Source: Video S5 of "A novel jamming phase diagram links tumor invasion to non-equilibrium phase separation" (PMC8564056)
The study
The authors embed spheroids of human breast cell lines in 3D extracellular matrix, measure cell shape, packing and movement, and compare them with a computational model in which cell motility and collagen density are varied.

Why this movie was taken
It is an invasion assay testing a prediction of the model. Spheroids of MCF-10A, a non-tumorigenic human breast epithelial line, were formed for 48 h in low-attachment wells with 2.5% Matrigel, then embedded in rat-tail collagen I. Four panels, left to right: 1, 2, 3 and 4 mg/ml collagen. Transmitted-light DIC, greyscale, no fluorescent marker; according to the methods, z-stacks were taken every 10 min for 48 h and shown as minimum intensity projections, so spheroid and cells look dark on a light background. Scale bar 200 µm in each panel. A clock in hours:minutes is printed in each panel; the frames supplied read 13:40 and 14:00, although the caption describes a 48 h recording, so the span covered here is unsure.

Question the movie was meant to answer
How do the spheroid, its edge and its cells behave over time at each collagen concentration, and do the four conditions differ?

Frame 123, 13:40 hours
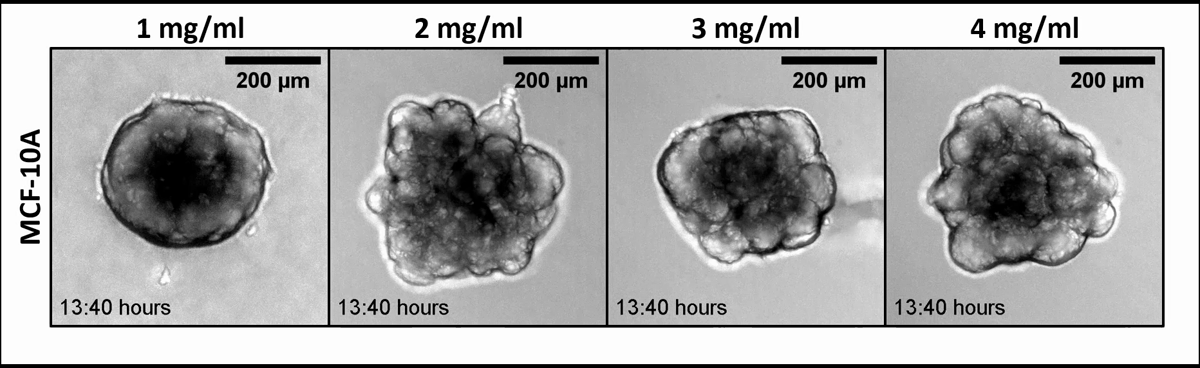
MCF-10A cells are non-tumorigenic mammary epithelial cells that hold together through E-cadherin junctions coupled to contractile actomyosin. On or in Matrigel they are known to build rounded acini covered by basement membrane (PMC4493126). Here they sit as a cohesive mass in collagen I, a fibrous stromal matrix that their integrins can grip and pull. Denser collagen generally offers more ligand and stiffness but smaller pores, so the assay asks whether cell motility and cohesion or matrix confinement decides if the edge stays closed, advances as a group or sheds single cells.

All four spheroids began imaging at 00:00 as clusters of rounded lobes, so the lobes probably formed before embedding, perhaps as acinus-like groups. By 13:40 the 1 mg/ml lobes have merged into one nearly round mass with a smooth rim, as expected if adhesion and tension reduce free surface. At 2, 3 and 4 mg/ml, clefts still separate many-celled lobes; the 2 mg/ml one also carries a small pointed projection. The masses, roughly 330–400 µm across, send no stream of cells into the collagen. One pointed body, still on a stalk at 13:00, now lies free about 65 µm from the 1 mg/ml rim, probably a shed cell. The dark centres mainly reflect thickness and the minimum projection, so they do not show a dead core.

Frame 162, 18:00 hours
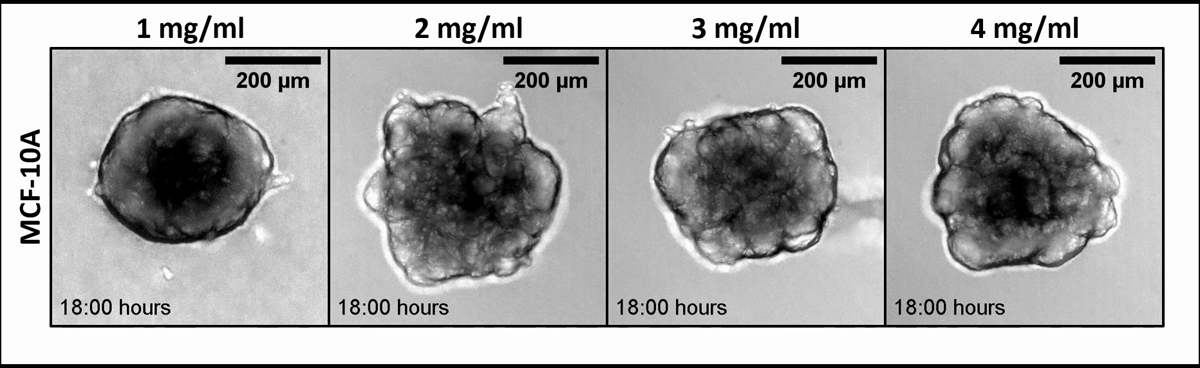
Cohesion still dominates, while a loose MCF-10A cell at 1 mg/ml probably divides in the collagen. Below the spheroid, the shed body stretches at 14:00 and by 14:20 is replaced by two rounded bodies about 40 µm apart, most likely daughters, although a travelling pair could also have parted. The nearer one moves back and fuses with the outline by 17:00, probably rejoining the epithelium; the other stays out. A second loose body at the lower right rim starts to move off after 16:00. So the surrounding collagen already holds living, motile cells.

The 1 mg/ml rim also draws out on the right into a small point, first a bead near 15:00, then a spike by 16:20 that lengthens to 18:00, and a smaller point appears on the opposite side. Probably edge cells grip and pull on the loose fibres, locally beating surface tension; fibres are not resolved.

At 2–4 mg/ml the lobes flatten and their clefts become shallower with little overall growth, suggesting that neighbouring groups merge through adhesion and contraction. This weakens my reading of them as stable acinus-like units. At 2 mg/ml the old projection persists and another begins at the upper left; 3 mg/ml gains small protrusions there too.

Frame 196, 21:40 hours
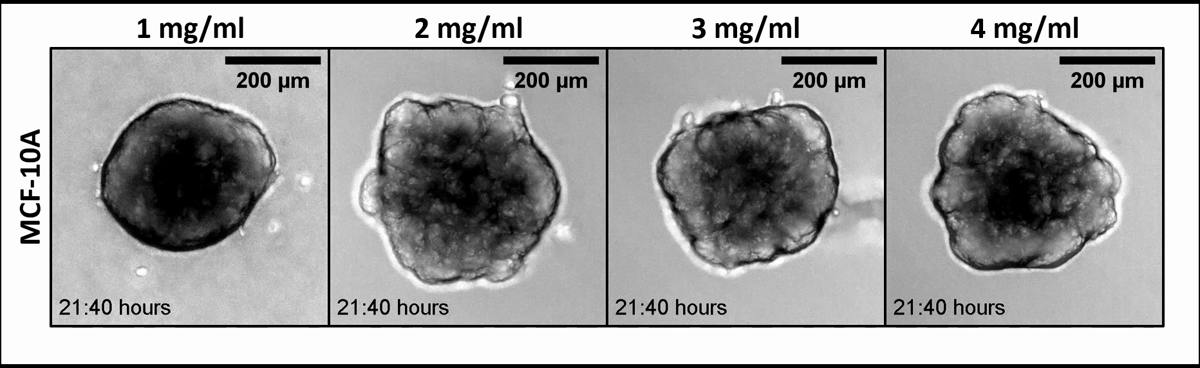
Single cells probably detach at both 1 and 2 mg/ml while the epithelia stay closed. At 1 mg/ml the spike lasts until about 19:00. By 19:40 its base has shortened and a small bright body sits beyond it, then drifts to roughly 60 µm from the rim by 21:40. Most likely a tip cell lost its junctions to the followers, and cortical tension drew the base back. A breaking cell extension could look similar. My earlier idea that traction was beating surface tension held only briefly. Below, the other loose body approaches, meets the rim near 19:00, reappears by 20:00 and moves away. It is probably a motile cell that failed to join stably, though contact hides its identity.

At 2 mg/ml a bright body stands off the tip of the projection by 19:20, and another emerges at the lower right rim by 20:00 and sits just outside it by 21:20; both are probably single cells leaving. Meanwhile clefts keep filling at 2–4 mg/ml, especially beside the 2 mg/ml projection, which shortens to a rounded knob. This supports merging of lobes through adhesion and contraction. At 3 mg/ml, beadlike protrusions persist without becoming strands; 4 mg/ml keeps some lobes and shows no clear invasion.

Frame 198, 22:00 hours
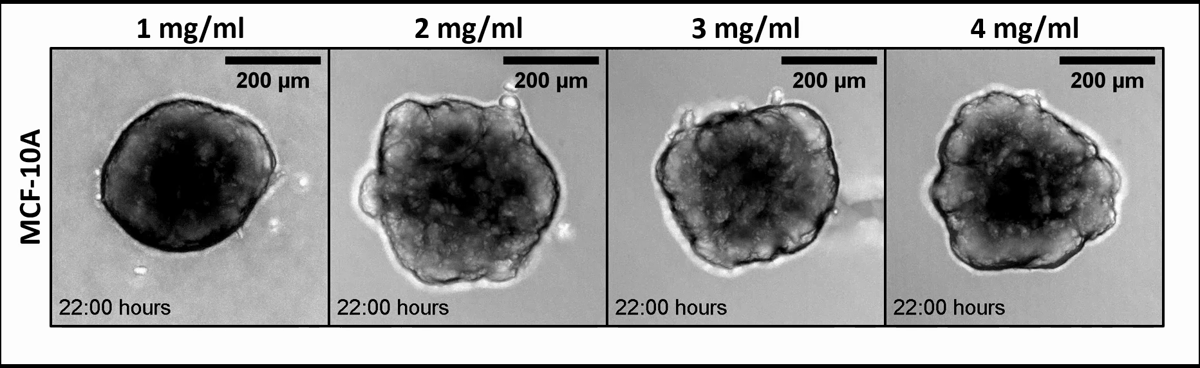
The four epithelia hold their shape over these 20 minutes, so junctional cohesion and cortical tension appear to be in near balance with any pull from the collagen. No rim advances and no strand forms. At 2–4 mg/ml the remaining clefts, the 2 mg/ml knob and the 3 mg/ml beads stay essentially as they were, which fits lobe merging being a process of hours, set by slow junction turnover and cell rearrangement.

Activity is limited to single cells and fine extensions at 1 mg/ml. The loose body below the spheroid stretches from a compact oval to a longer shape with almost no net travel. It is probably a living cell spreading along the matrix, although rotation could look similar. The presumed shed cell stops moving outward and, if anything, sits a few micrometres closer to the rim, so it shows no sustained escape. Small projections on the rim also shift slightly, probably reflecting local probing rather than invasion.

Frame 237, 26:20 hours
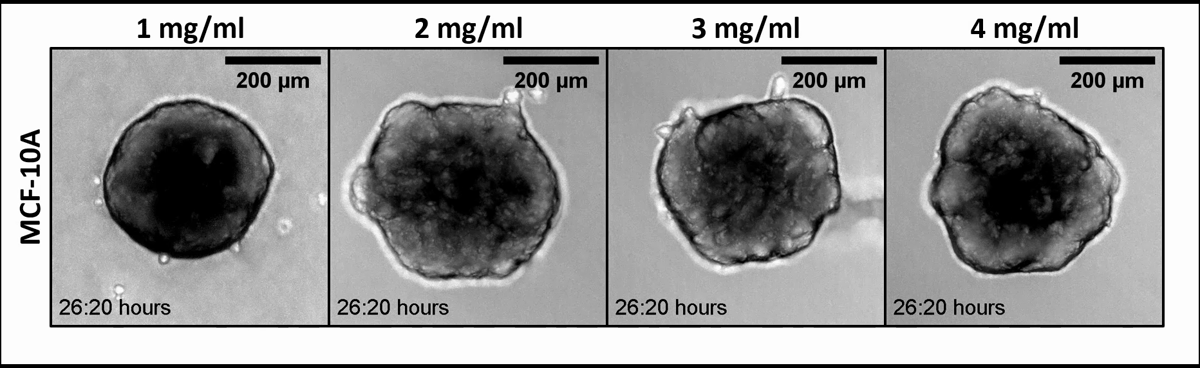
Epithelial cohesion still closes every rim, while individual cells at low density become more mobile. At 1 mg/ml, the remnant of the spike shrinks from a small loop at 22:40 to nothing by about 25:40, probably as cortical tension and junctions draw it back into the rim. The presumed shed cell now travels from roughly 60 to 110 µm from the rim, about 12 µm per hour, so its pause was temporary. The loose body below also moves away. An edge cell emerges from the lower rim: a short process at 23:20 lengthens by 24:00, then rounds up by 24:20 and stays against the epithelium, as if it extended toward the matrix and lost its grip.

At 2 mg/ml, a loose body beside the right rim meets it and is no longer distinct by 26:20, perhaps rejoining the epithelium, while the knob grows sideways with a bead beyond it. At 3 mg/ml, the small protrusions lengthen slightly, suggesting local matrix probing, but no multicellular strand follows. Clefts continue to smooth at 2 mg/ml and, more weakly, at 4 mg/ml.

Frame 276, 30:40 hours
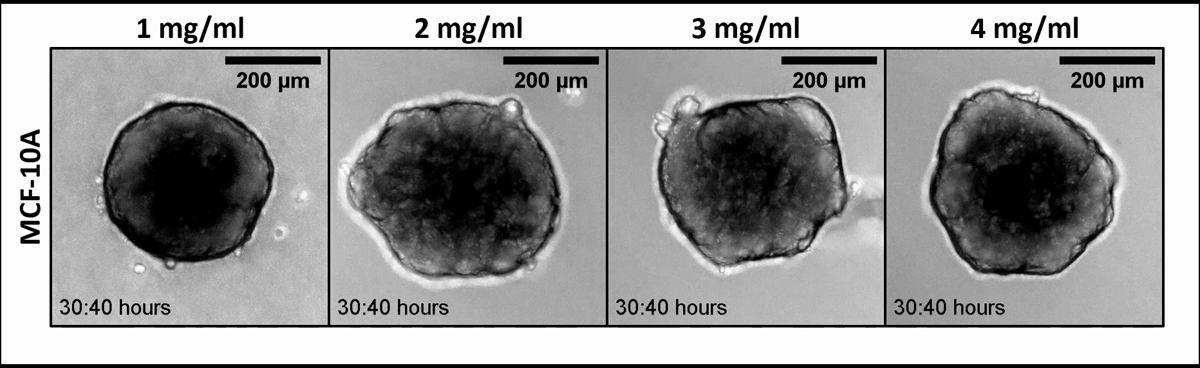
Epithelial cohesion now reverses several escapes. At 1 mg/ml, the rounded body at the lower rim enlarges and moves about 15 µm out by 28:00, then returns by 29:00 and sits against the rim at 30:40. It is probably a live motile cell that briefly detached or stretched on a tether, then re-adhered through E-cadherin. The presumed shed cell peaks near 120 µm at 27:00, then travels back to about 65–70 µm, and the loose body below approaches from about 100 to 30 µm. The outward travel was therefore not sustained escape; these cells may be wandering, or contraction of the collagen may be drawing them in.

At 2 mg/ml, the knob retracts to a compact bump while a body beyond it moves away, perhaps a released cell, though the scale label obscures it. At 3 mg/ml, the top protrusion withdraws by about 29:00, the upper-left cluster swells and a small point emerges on the right. At 4 mg/ml, the left cleft flattens further, supporting continued lobe merging, with no invading strand.

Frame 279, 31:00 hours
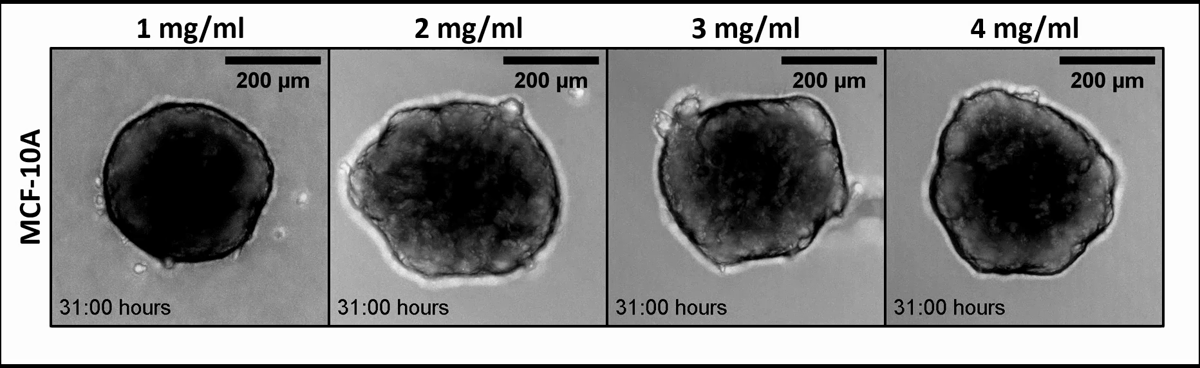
Cohesion and matrix pull stay near balance over these 20 minutes. All four epithelia keep their outlines, and no rim advances or sends a strand into the collagen. The lobes at 2–4 mg/ml, the 2 mg/ml bump and the 3 mg/ml cluster barely change, again fitting remodelling that takes hours. The spheroids' darker interiors come with a darker background, so they do not show compaction or cell death.

The clearest activity is at single-cell scale at 1 mg/ml. The rounded body at the lower rim becomes less distinct and sits flatter against the epithelium, probably because its contact is widening as it re-adheres, though the dimmer image also lowers its contrast. Nearby, a loose body gains a short point facing the spheroid with almost no net travel, perhaps a protrusion testing the matrix. The two loose bodies on the right also stay in place, so their earlier approach has paused. This argues against fast, steady drawing-in by collagen contraction, but does not exclude a slow pull.

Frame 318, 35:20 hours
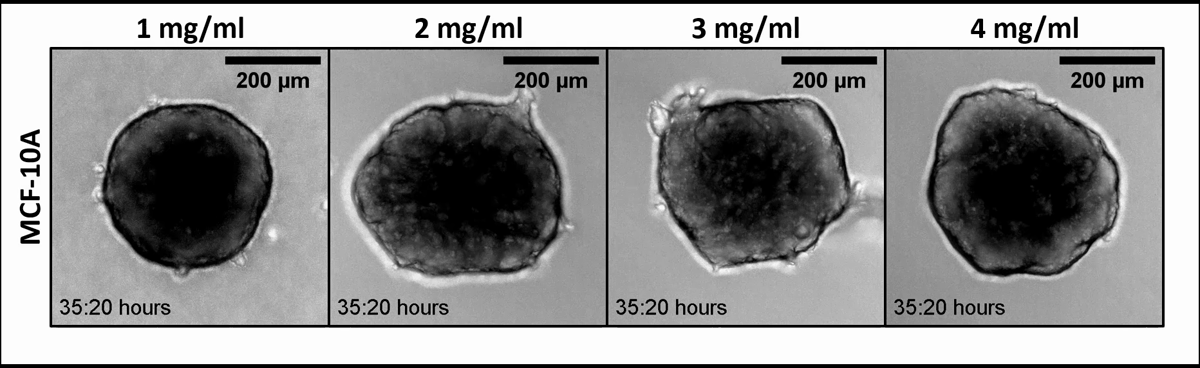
Single cells keep leaving and probing while the epithelia stay closed. At 1 mg/ml, the presumed shed cell travels out again, from about 65 µm to at least 110 µm from the rim by 34:20, at the edge of view, while its neighbour first drifts outward, then comes back toward the spheroid. Opposite movements this close together favour independent migration over the collagen-contraction pull I suggested. The rounded body at the lower rim merges into the outline by 32:20, supporting re-adhesion; a small point appears nearby at 34:00 and rounds into a bump. The loose body below, by now within about 15 µm of the rim, shrinks at 34:40 and is lost against it by 35:00, so it probably rejoins the epithelium, though it could have moved out of depth.

At 2 mg/ml, the compact bump stretches into a tapered projection, so its retraction was reversible, probably through renewed traction. The body beyond it moves out of view, and one at the opposite tip separates and leaves, both probably released cells. At 3 mg/ml, the upper-left cluster extends more beads but no strand. At 4 mg/ml, small rim bumps flatten, consistent with continued cohesion.

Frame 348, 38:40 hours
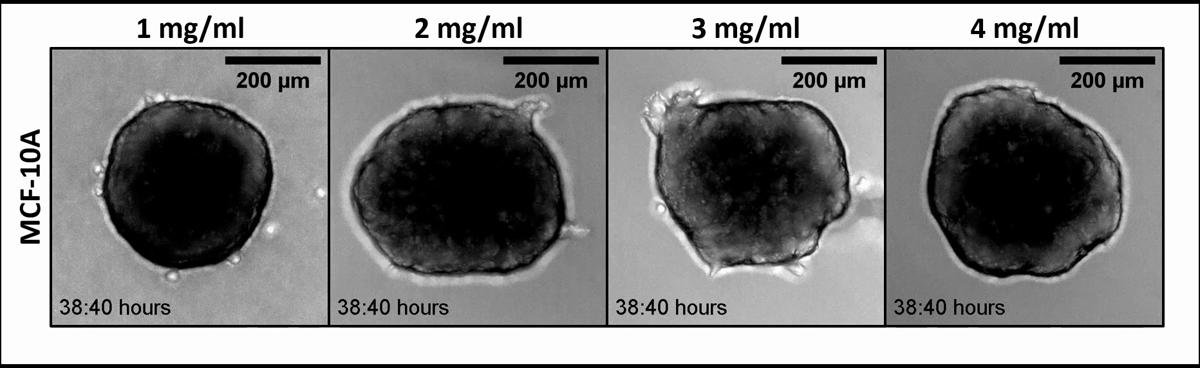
Local traction keeps drawing out fine extensions while junctions hold the four epithelia closed, and no multicellular strand forms. At 2 mg/ml, the clearest change is a short point on the lower right rim that lengthens steadily into a thin process about 50 µm long, probably one edge cell gripping collagen. The upper projection broadens and bends outward with a knobbed end, so it persists without leading followers, while the outline between these sites smooths further.

At 1 mg/ml, the presumed shed cell holds near 100 µm, going from an elongated, two-part shape at 36:20 to a rounder one. It may be pausing between steps, though division is not excluded. Its neighbour barely travels. The bump on the lower rim becomes a rounded body sitting slightly off it, and small beads emerge at the upper left.

At 3 mg/ml, the swollen part of the upper-left cluster breaks up into smaller beads. The right point rounds into a body that stands just off the rim from about 37:20 to 38:20 and then moves back, probably another cell whose detachment is reversed, and small protrusions appear below, so probing shifts between sites. The 4 mg/ml epithelium changes little in shape.

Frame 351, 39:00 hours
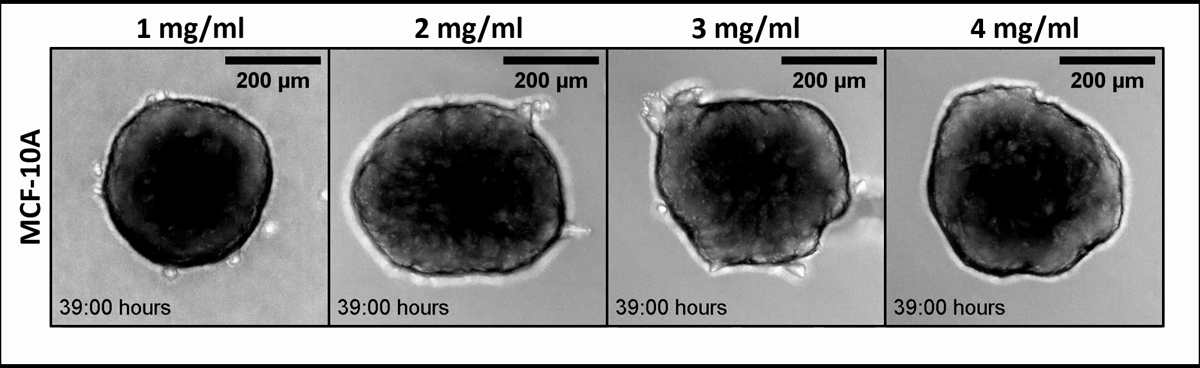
The four epithelia keep their outlines over these 20 minutes, so cohesion still balances local traction, and visible activity is limited to single cells and protrusion tips. At 1 mg/ml, the presumed shed cell moves roughly 10 µm farther out, to the edge of view, while its neighbour hardly moves. This favours a pause between migratory steps over my alternative of division, since no second daughter separates. The lower-rim body sits slightly closer to the epithelium, perhaps renewing contact.

At 2 mg/ml, the end of the upper projection changes from a bent, broad tip to a rounder bead still joined to its base. The tip cell may be losing its grip on the collagen and rounding up, possibly before release, but no gap has opened. The thin process on the lower right keeps its length, so its anchorage probably holds. The 3 mg/ml protrusions persist without followers. At 4 mg/ml, the brighter interior comes with a brighter background, so it does not show loosening.

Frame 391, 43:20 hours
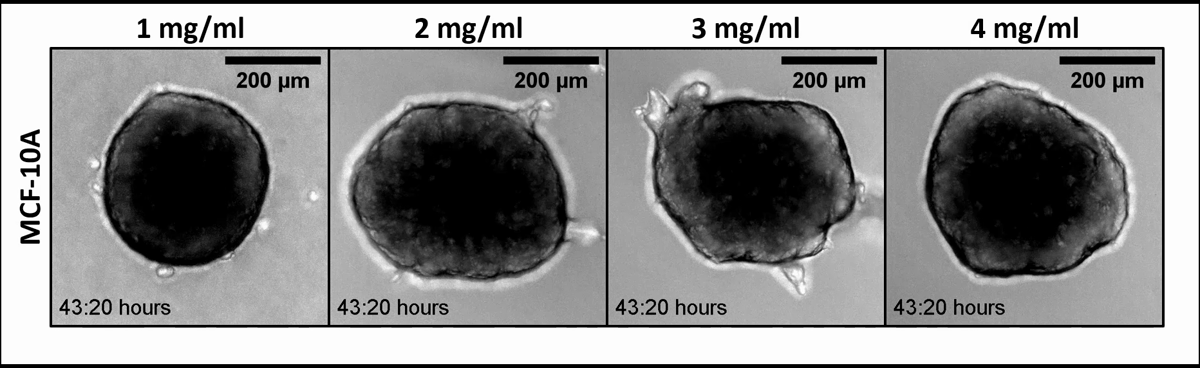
Epithelial cohesion still closes all four rims, but a few edge cells at 2 and 3 mg/ml now commit more of themselves to the collagen. At 2 mg/ml, the thin lower-right process grows from about 50 to at least 80 µm by 42:00, reaching the edge of view, and then thickens near its base and gains a bead, perhaps as a cell body moves into it. The upper knob stays attached, so the release I suggested has not occurred. At 3 mg/ml, the small protrusion on the lower rim lengthens into a tapered process roughly 70 µm long by 43:00, and the upper-left cluster resolves into an outer pointed group and a rounded lobe. One or a few cells are probably pulling on fibres while the rest round up under cortical tension; no strand follows.

At 1 mg/ml, the presumed shed cell turns back about 20 µm, again wandering rather than escaping, and its neighbour reaches the rim by about 39:40 and stays against it, probably re-adhering. At 4 mg/ml, the upper-right notch smooths by 43:20 and the right side bulges slightly, fitting continued remodelling of a closed epithelium rather than invasion.

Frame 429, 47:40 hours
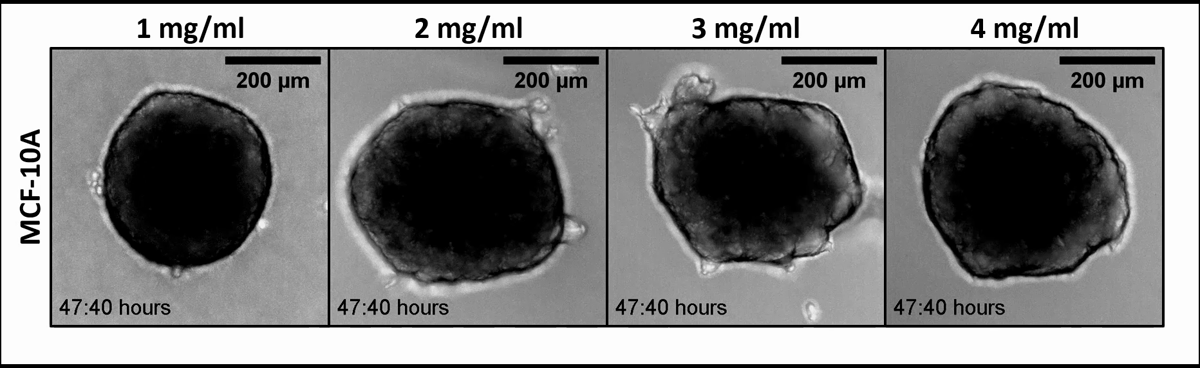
A single MCF-10A cell probably leaves the epithelium at 3 mg/ml, while all four main masses stay closed. The tapered process on the lower rim keeps lengthening and pinches into a broad part at the rim and a narrow outer body by 44:40–45:20. By 46:40 the outer body has pulled almost clear, at 47:00 only a thin thread points back, and by 47:40 a rounded-to-oval body lies roughly 100 µm out, with only small bumps left at the rim. Traction at the tip probably outlasted its junctions, and the rear then let go. The part behind it shrinks back instead of following. At upper left, the pointed group blunts, then re-extends a thin arm.

At 2 mg/ml, the lower-right process rounds and shortens, then tapers again, so its cell does not advance steadily; a new bead appears beside the upper knob at 46:40. At 1 mg/ml, the presumed shed cell heads out to the edge of view, while the lower-rim body flattens to a small bump by about 46:20. At 4 mg/ml, the upper-right outline straightens, and one short spike rises at the top from 44:20 and withdraws by 46:20, so probing occurs here too but is brief. Near 48 h, escape remains a matter of single cells, not collective invasion, with no simple trend across collagen density.

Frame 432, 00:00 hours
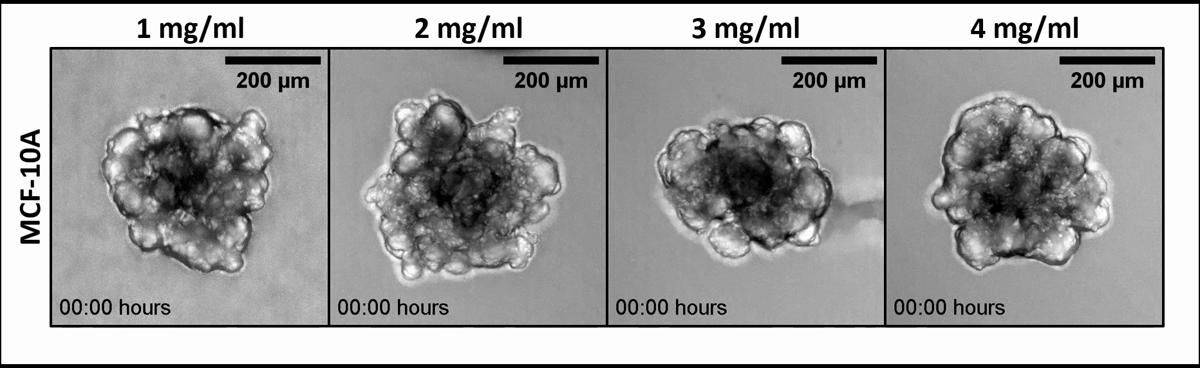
The recording has returned to its start, so this is not sudden disintegration: the 00:00 frame shows the MCF-10A spheroids as they began in collagen. All four are loose clusters of rounded, translucent lobes separated by deep clefts, including the 1 mg/ml one that was round by 13:40. The lobes were therefore there at the start of imaging, probably formed in low-attachment culture, and collagen density did not create them.

Against this start, the 47:40 epithelia have filled their clefts and smoothed their rims at every density, fastest at 1 mg/ml. Junctional adhesion and actomyosin tension probably merged the lobes. Projected area also rose, by about 18% at 1 mg/ml, 35% at 2 mg/ml and roughly half or more at 3 and 4 mg/ml, and interiors turned nearly opaque. Proliferation and a thicker light path probably both contribute, with tighter packing possible; the more complete rounding at 1 mg/ml may also hide some growth in depth.

At 2 mg/ml, a narrow beaded lobe already sits near the later upper projection, which is thus probably its remnant rather than new invasion. No loose bodies are evident at 1 mg/ml, supporting later release from the spheroid.

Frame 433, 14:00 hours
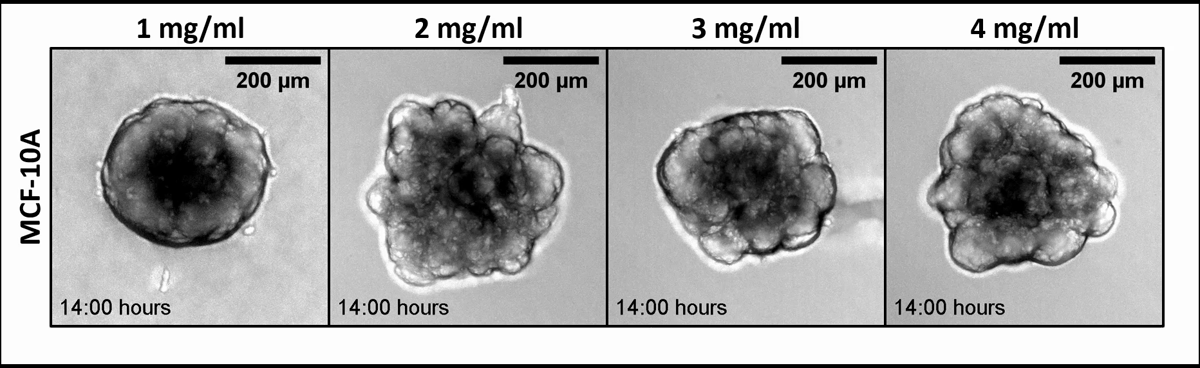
The MCF-10A lobes merge into a single rounded epithelium at 1 mg/ml within these 14 hours, while at higher density merging is only partial. At 1 mg/ml the clefts close, the lower lobes draw up by about 50 µm and a smooth rim forms; the opening hours of the movie, which cover this same span, show most of this done by about 10:00. The outline rounds while projected area falls by about 5%, so this is mainly rearrangement, probably adhesion and cortical tension minimising free surface, rather than growth. The darker interior fits closer packing or a thicker light path.

At 2–4 mg/ml, shallower clefts still divide the lobes, though the 3 mg/ml rim has smoothed at its upper left, and areas rise by about 10%. Denser collagen may resist the shape change, but with one spheroid per density, starting shape could also contribute. The 2 mg/ml projection still stands where the beaded lobe was, supporting its origin as a remnant.

Two loose bodies now lie near the 1 mg/ml rim, one compact, one elongated. The elongated one grew from the lower rim on a stalk between about 10:00 and 13:00 and broke free by 13:40, so it is probably a shed cell; the compact one likewise appeared beside the rim.

